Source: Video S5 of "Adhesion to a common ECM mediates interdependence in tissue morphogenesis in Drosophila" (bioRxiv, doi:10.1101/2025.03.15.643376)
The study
The authors film living Drosophila embryos during dorsal closure, when the two lateral epidermal sheets move to meet at the dorsal midline and the main tubes of the respiratory (tracheal) system, the dorsal trunks, also shift dorsally. They ask whether and how the two tissues affect each other.

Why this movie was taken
It is a close-up, high time resolution view of dorsal trunk cells in an embryo with no perturbation described. Both markers are driven only in tracheal cells by btl-gal4: CD4::mIFP (red) labels membranes and Utrophin::GFP (cyan) labels filamentous actin; overlap looks whitish. The epidermis is not labelled. Single panel, live confocal imaging (60x water objective). The printed clock runs from 1.0 to 26.5 min in the usable frames; the exact frame interval is not stated. Scale bar 10 µm. The orientation of the view and whether frames are projections are not stated for this movie.

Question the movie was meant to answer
What do the shape, edges and actin of dorsal trunk cells look like over time, and how much do they change?

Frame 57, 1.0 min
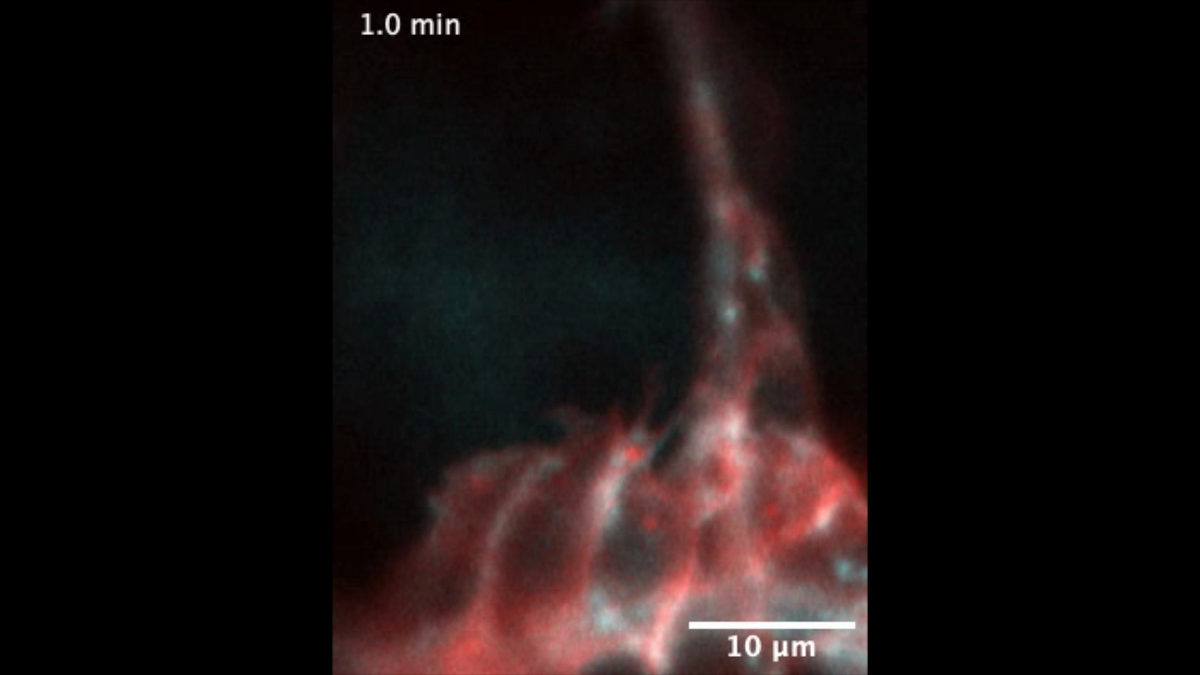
The dorsal trunk is an epithelial tube whose cells point their apical surfaces at the lumen and their basal surfaces at the surrounding tissue. Thinner branches grow from it. During dorsal closure the trunk moves dorsally while the overlying epidermis, unlabelled here, advances in the same direction. If trunk cells crawl, their outward edges should carry actin-rich lamellipodia or filopodia that turn over within minutes. If they hold on to neighbouring tissue, they should carry small protrusions that last. If they are merely carried along, those edges could stay smooth. The movie probes this through CD4::mIFP, which marks tracheal membranes, and Utrophin::GFP, which binds filamentous actin.

At 1.0 min the trunk cells stand side by side as columns a few micrometres wide. Membrane and actin signals coincide along their lateral contacts, as expected of a cohesive epithelium, although neighbouring membranes also add up there. The outward, probably basal, edge is not smooth: thin projections 2–3 µm long rise mainly from the cell beside the branch, with smaller ones farther along the trunk, and a fine actin-containing strand spans a gap beside the branch base. The tapering stalk, probably a dorsal branch, contains small actin puncta and joins the trunk where both markers are strong. The trunk cells therefore already bear protrusions, but one frame cannot show whether these are exploratory, adhesive or under tension.

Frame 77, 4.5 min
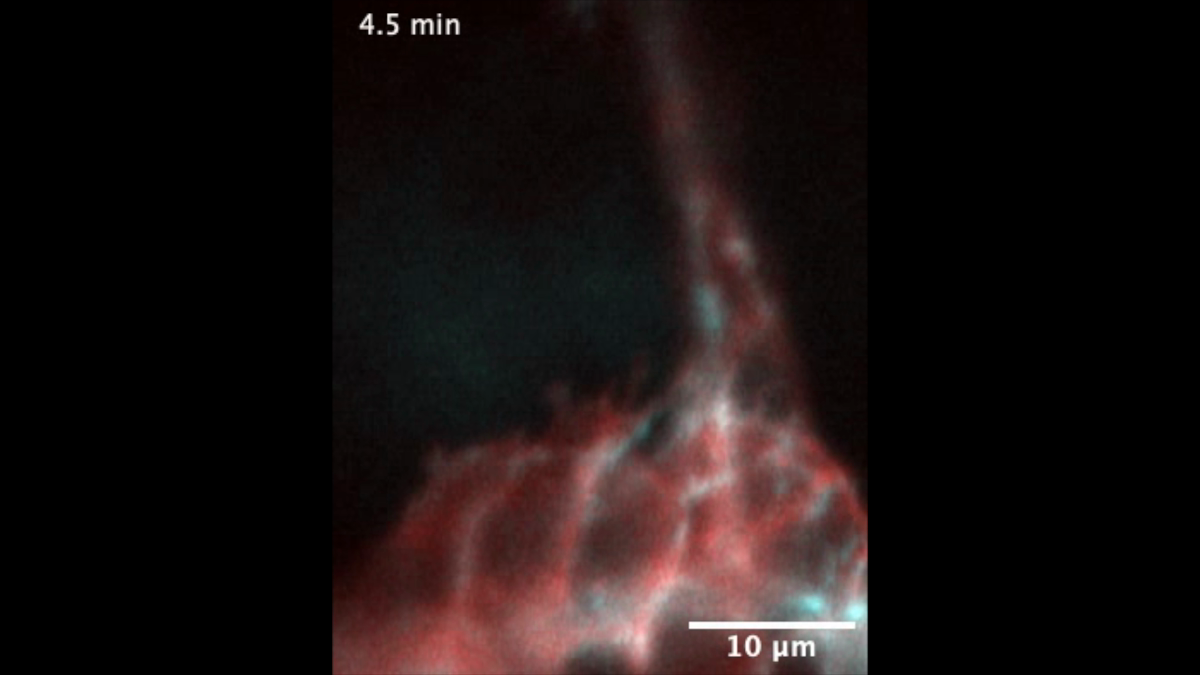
The trunk cells remodel their actin within minutes while their columnar arrangement, neighbour contacts and outward protrusions hold. The trunk and branch base shift together by about 1.3 µm, as much toward the side from which the branch extends as along the trunk. This is tissue or embryo movement and not one cell crawling past another. The cell beside the branch keeps its fine, membrane-rich projections: they bend and change outline, but the same ones stay at the same sites relative to the branch base throughout these 3.5 min. They stay small and no broad lamellipodium spreads. That persistence looks more like a maintained protrusive edge than a searching one.

Utrophin::GFP changes more inside the sheet. A patch at one lateral contact brightens around 2–3 min and then spreads and fades, a stepped contact below the branch base sharpens from about 3.5 min, and actin builds up deeper in the neighbouring region by 4–4.5 min. Such changes probably reflect local assembly or contractility, although cells moving through focus could contribute. The branch's puncta give way to a more elongated patch. The actin strand beside the branch base persists throughout, more like a maintained edge bundle or attachment than a transient filopodium; its tension remains untested.

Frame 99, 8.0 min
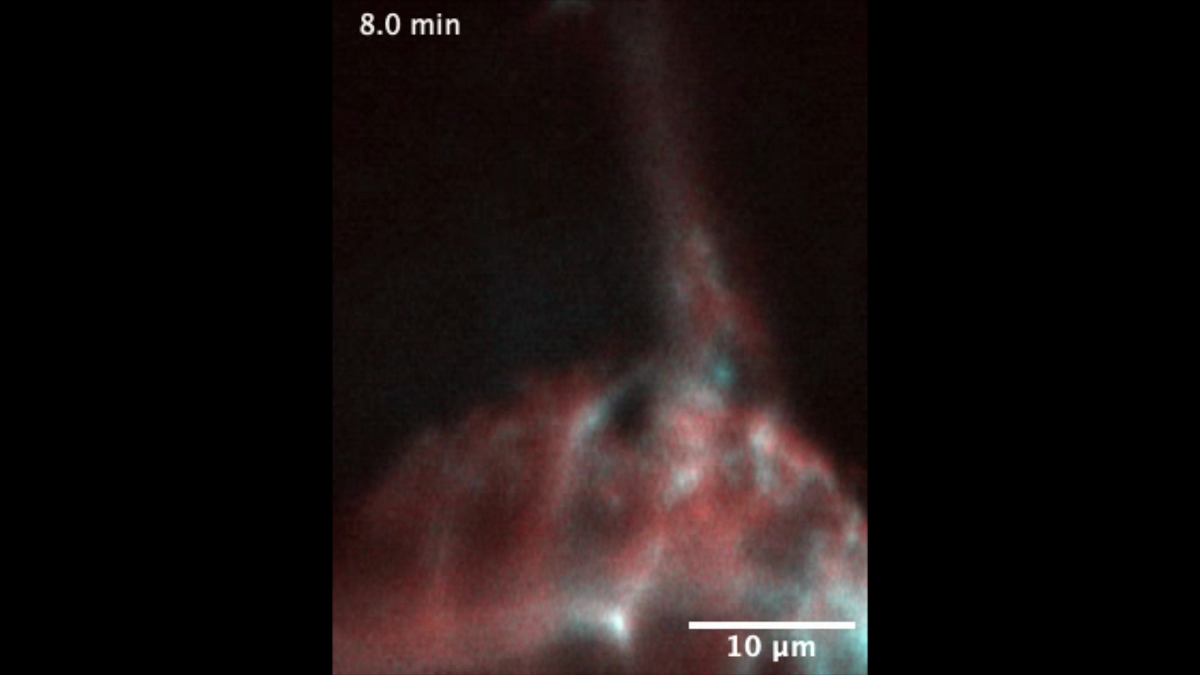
The trunk cells keep redistributing actin among existing contacts without exchanging neighbours, so the changes look like cortical remodelling within a cohesive epithelium. Utrophin::GFP strengthens relative to membrane from about 5 min along the lateral contact leading to the gap beside the branch base, peaks near 6 min and stays prominent until about 7 min. The gap opens slightly, and the earlier strand now looks continuous with this contact: a curved actin bundle along the gap's margin, perhaps resisting its opening, though no tension was measured. Actin flares briefly at the branch base around 5.5–6 min, while neighbouring trunk contacts brighten and fade at different times, as expected of local rather than tissue-wide regulation.

The projections on the cell beside the branch can still be recognised at about 6 min, and no broad lamellipodium appears. By 8.0 min that edge looks smoother, but softer focus prevents calling this retraction; the cell's outward edge itself has stayed within about 1 µm of its place relative to the branch base. Trunk and branch base meanwhile move together by almost 2 µm over these 3.5 min, partly along the trunk and partly toward the branch side. This is again whole-tissue displacement, whose driver is not visible here.

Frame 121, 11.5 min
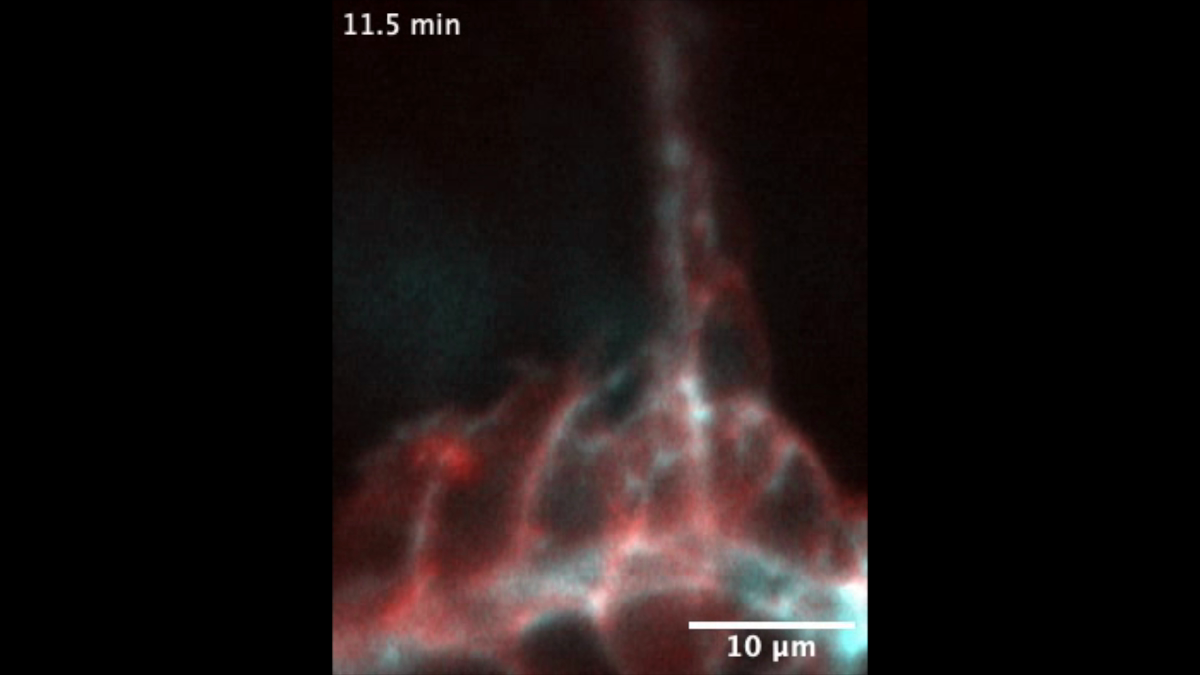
The trunk cells keep their cohesive columnar organisation while individual contacts gain and lose actin. On the stepped contact below the branch base, Utrophin::GFP stands out most against the membrane at 10.5–11 min and drops sharply by 11.5 min. Actin on the gap-side contact also declines after about 10 min, although the strand across the gap persists. This fits locally timed cortical turnover, but the optical plane changes in the same minute, so part of the drop may be a change in which part of the contact is cut.

From 10.5 min, and again at 11.5 min, the plane cuts the cells more crisply, so the newly clear midline contact and twin-stranded branch need not be new structures. An actin-rich band now runs along the inner ends of the columns, probably the apical cortex around the lumen. A CD4::mIFP-rich patch without matching actin appears near one cell's outer end, perhaps folded or internalised membrane rather than an actin-driven protrusion.

The trunk moves another 1.3 µm or so, again with a component toward the branch side, while the distal branch swings back by 1.5–2 µm to stand more upright. Thin outward projections are visible again on the same cell beside the branch, so the smoother edge at 8.0 min was probably a focus effect. No lamellipodium has formed.

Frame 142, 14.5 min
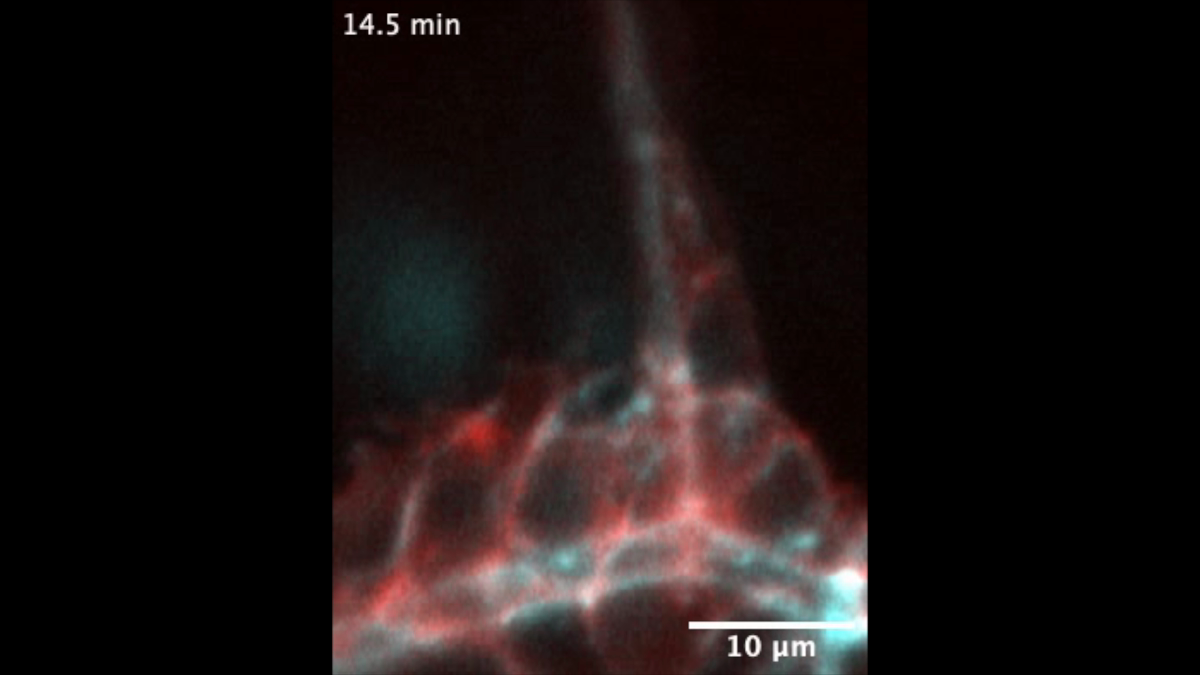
The dorsal trunk cells keep their neighbours and columnar shape while the dorsal branch leans over again. Its distal part swings about 2 µm while the branch base and trunk shift less than 1 µm, so the branch pivots at its base instead of simply moving with the trunk. This reverses its recent return toward upright, so the branch rocks rather than bending one way. Pulling from its tip or movement of surrounding tissue could explain this; the frames show neither.

The actin-rich inner band resolves by about 13 min into two strands 3–4 µm apart with a darker strip between them and rounded cells beyond. This fits two apical surfaces facing the trunk's lumen, with cells of the far wall coming into view. Actin keeps redistributing locally: Utrophin::GFP weakens at the branch base, builds along the branch-side margin of the gap from about 13 min, and collects in a patch within the inner band by 14.5 min. A bright punctum inside one cell appears only at 13.0 min, too brief to interpret.

The CD4::mIFP patch compacts by 13.0 min, then shifts 2–3 µm along the outer side of its cell and elongates, without matching actin. That mobility favours an internal membrane compartment or moving fold over a fixed attachment. The protrusive edge beside the branch stays in place.

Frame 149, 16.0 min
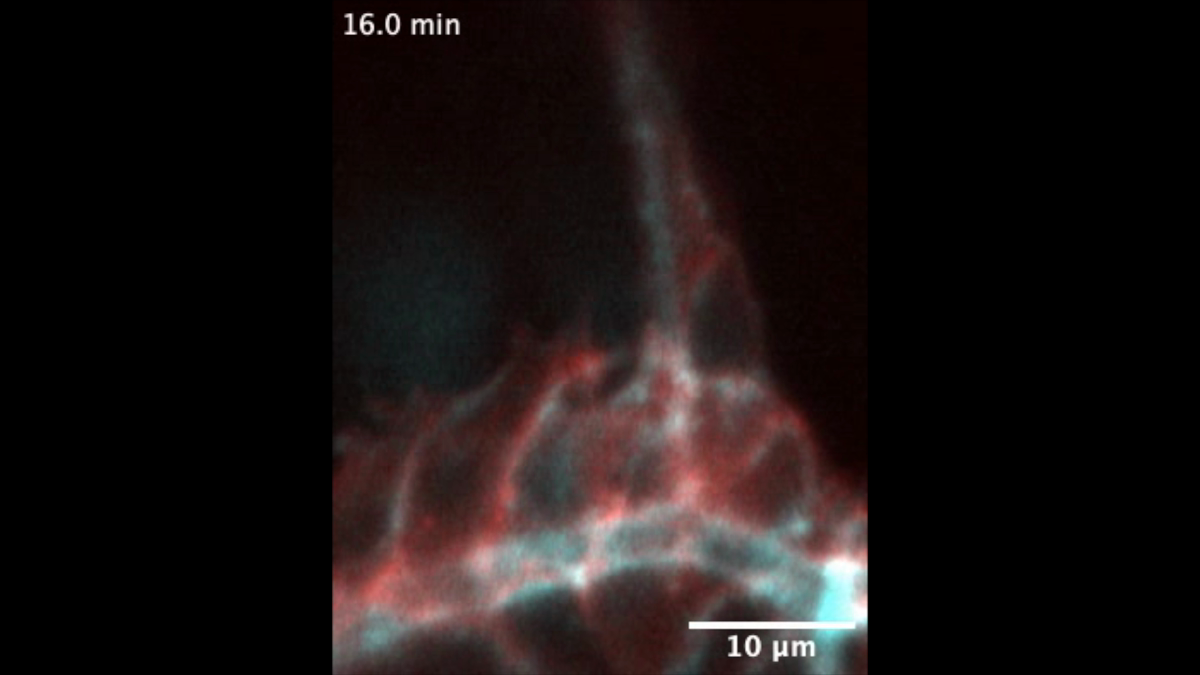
The trunk cells hold their neighbours and column shape while a CD4::mIFP-rich structure travels along their outward side. It leaves its original cell's outer edge, reaches the contact with the next cell by 15.5 min, then stretches past that contact over the gap margin by 16.0 min. It covers 7–8 µm in 1.5 min, while the trunk moves about 1 µm toward the branch side, and it still lacks matching Utrophin::GFP. Its passage across a cell boundary weakens my earlier idea of an internal compartment. It may instead be a travelling surface fold, or tracheal membrane debris carried by an unlabelled cell such as a macrophage, though no carrier is visible.

As it arrives, the gap narrows and the signal of its outer strand is dominated by membrane, either because the structure lies over the strand or because actin is lost. The patch in the probably apical band disperses by 15.5 min, and the midline contact gains actin by 16.0 min, so cortical actin keeps turning over locally.

The branch's swing has largely paused. The protrusive edge beside the branch keeps its position relative to the branch base as the structure passes, and nothing broadens into a lamellipodium.

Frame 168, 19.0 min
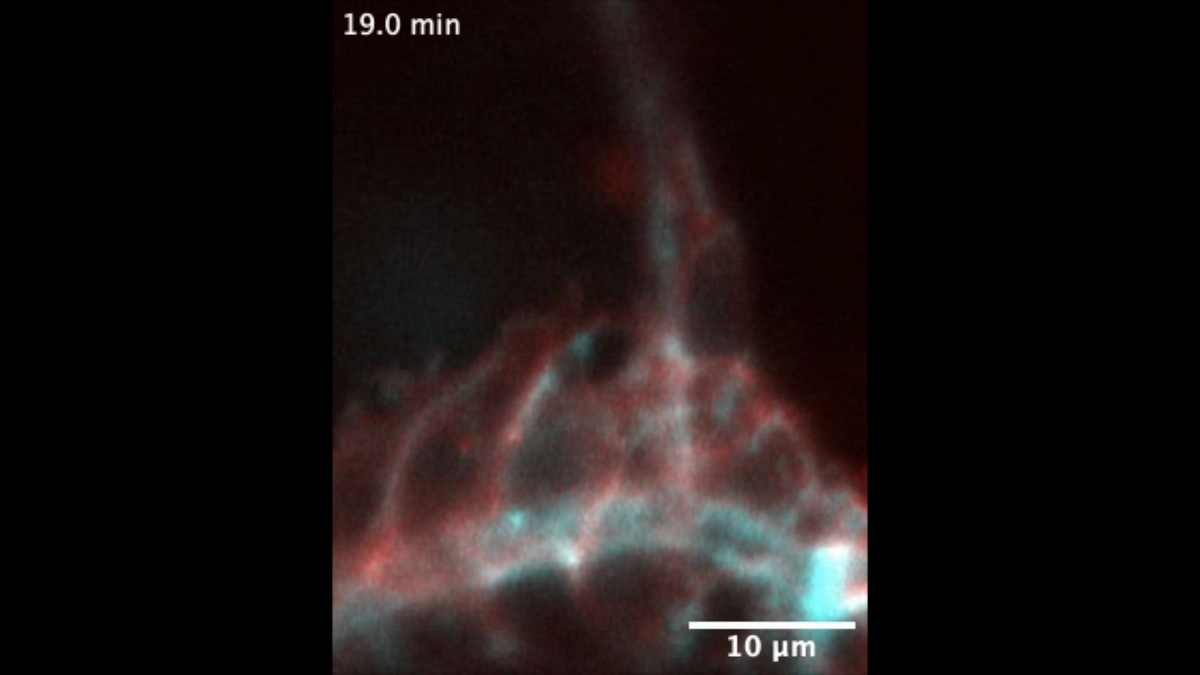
The trunk cells stay joined to the same neighbours while the CD4::mIFP-rich structure leaves the epithelium. It rounds up beside the branch base by 16.5 min, is clear of the trunk by 17.5 min, and then moves steadily alongside the branch, covering about 9 µm in 2.5 min before blurring out of focus. This separation rules out my idea of a fold still attached to the trunk. A shed tracheal fragment carried by a macrophage now fits better: its speed, just under 4 µm/min, is somewhat above the average of about 2.8 µm/min reported for stage 15 embryonic macrophages (PMC5695906). No carrier is labelled and passive drift remains possible. Its lack of Utrophin::GFP could mean that it contains little actin, or that GFP is quenched in an acidic phagosome.

The gap is plainly open again once the structure leaves, so its narrowing was probably temporary occupation or overlap. Utrophin::GFP then strengthens along the gap-side contact and at its outer end by 19.0 min, consistent with renewed cortical assembly. The densest actin in view is a block about 4 µm tall that spans both strands of the probably apical band. It keeps its place relative to the trunk cells, so the moving trunk has carried it into view. It may mark a fusion-cell site, since an actin track forms where dorsal trunk segments join (PMC5028017).

The trunk shifts about 1 µm toward the branch side, and the same cell beside the branch still bears its short projections, without a lamellipodium.

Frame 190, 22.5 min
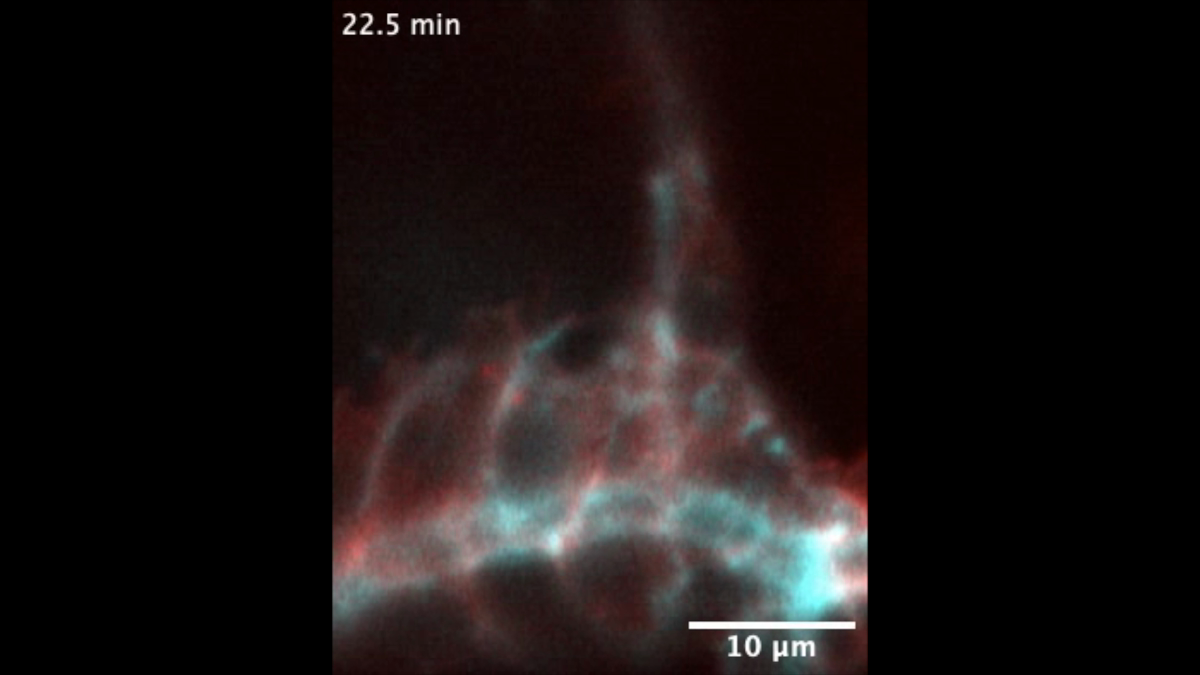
The trunk cells keep the same neighbours while actin turns over along their edges, and trunk and branch base move together by about 1.5 µm, as in earlier whole-tissue shifts. The branch, which had stayed leaning since about 14.5 min, swings back toward upright by about 2 µm from 19 to 22 min. It therefore rocks about its base, perhaps as its tip or the surrounding tissue moves.

In the cells across the branch from the gap, Utrophin::GFP forms a streak at the outer end of one contact by 20.0 min, fades, and reappears at 22.5 min as two foci near the outer edge. These could be adhesion sites or nascent protrusions, but nothing has yet grown from them. In the probably apical band, the inner strand brightens around 20–20.5 min and then weakens.

The gap lengthens and its outer margin carries a clearer actin strand at 21.5–22.5 min, consistent with a reinforced edge. Actin also sharpens along the branch stalk by 21.5 min, though focus may contribute.

The detached CD4::mIFP structure slows almost to a stop beside the branch and is nearly lost by 22.5 min; a second blurred one appears briefly opposite at 21.5 min. More than one mobile fragment fits debris in macrophages, still without proof of a carrier. The cell beside the branch keeps its short projections at the same site, without a lamellipodium.

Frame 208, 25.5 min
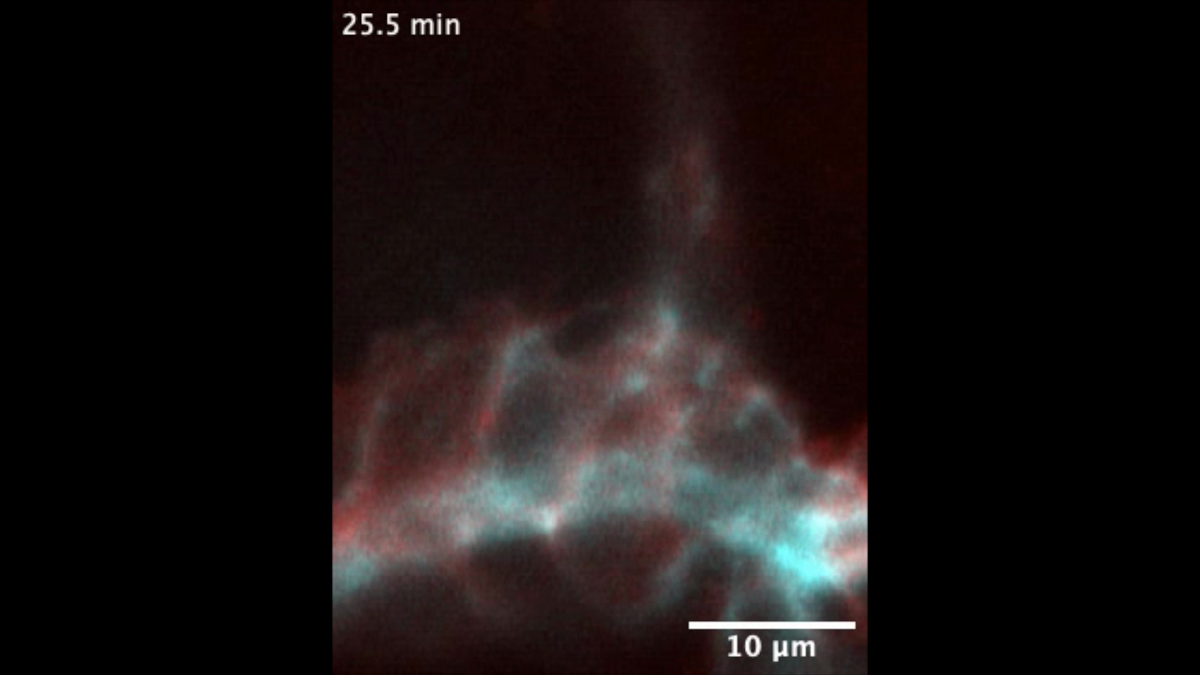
The trunk cells keep their neighbours while cortical actin moves through another round of local assembly and loss. In the cell across the branch from the gap, the two Utrophin::GFP foci join into a short arc by 23.0 min, which thins along the cell's rounded outer margin by 24.0 min and then weakens. Nothing grows outward from it, so my suggestion of nascent protrusions now looks less likely than a transient cortical patch.

The gap-side contact flares at its outer end at 23.0 min and fades within about half a minute, and the strand along the gap's margin loses actin while the gap stays open. That margin therefore does not need constantly high actin to persist. The dense actin block spanning the probably apical band becomes an oblique band by 25.5 min, through local remodelling, a shift in the optical plane, or both.

The trunk moves almost 1 µm farther toward the branch side, now with little net movement along its own length. Both markers dim in the branch, so focus probably contributes there. On the cell beside the branch, the outward edge keeps its short projections and its place relative to the branch base, without a lamellipodium.

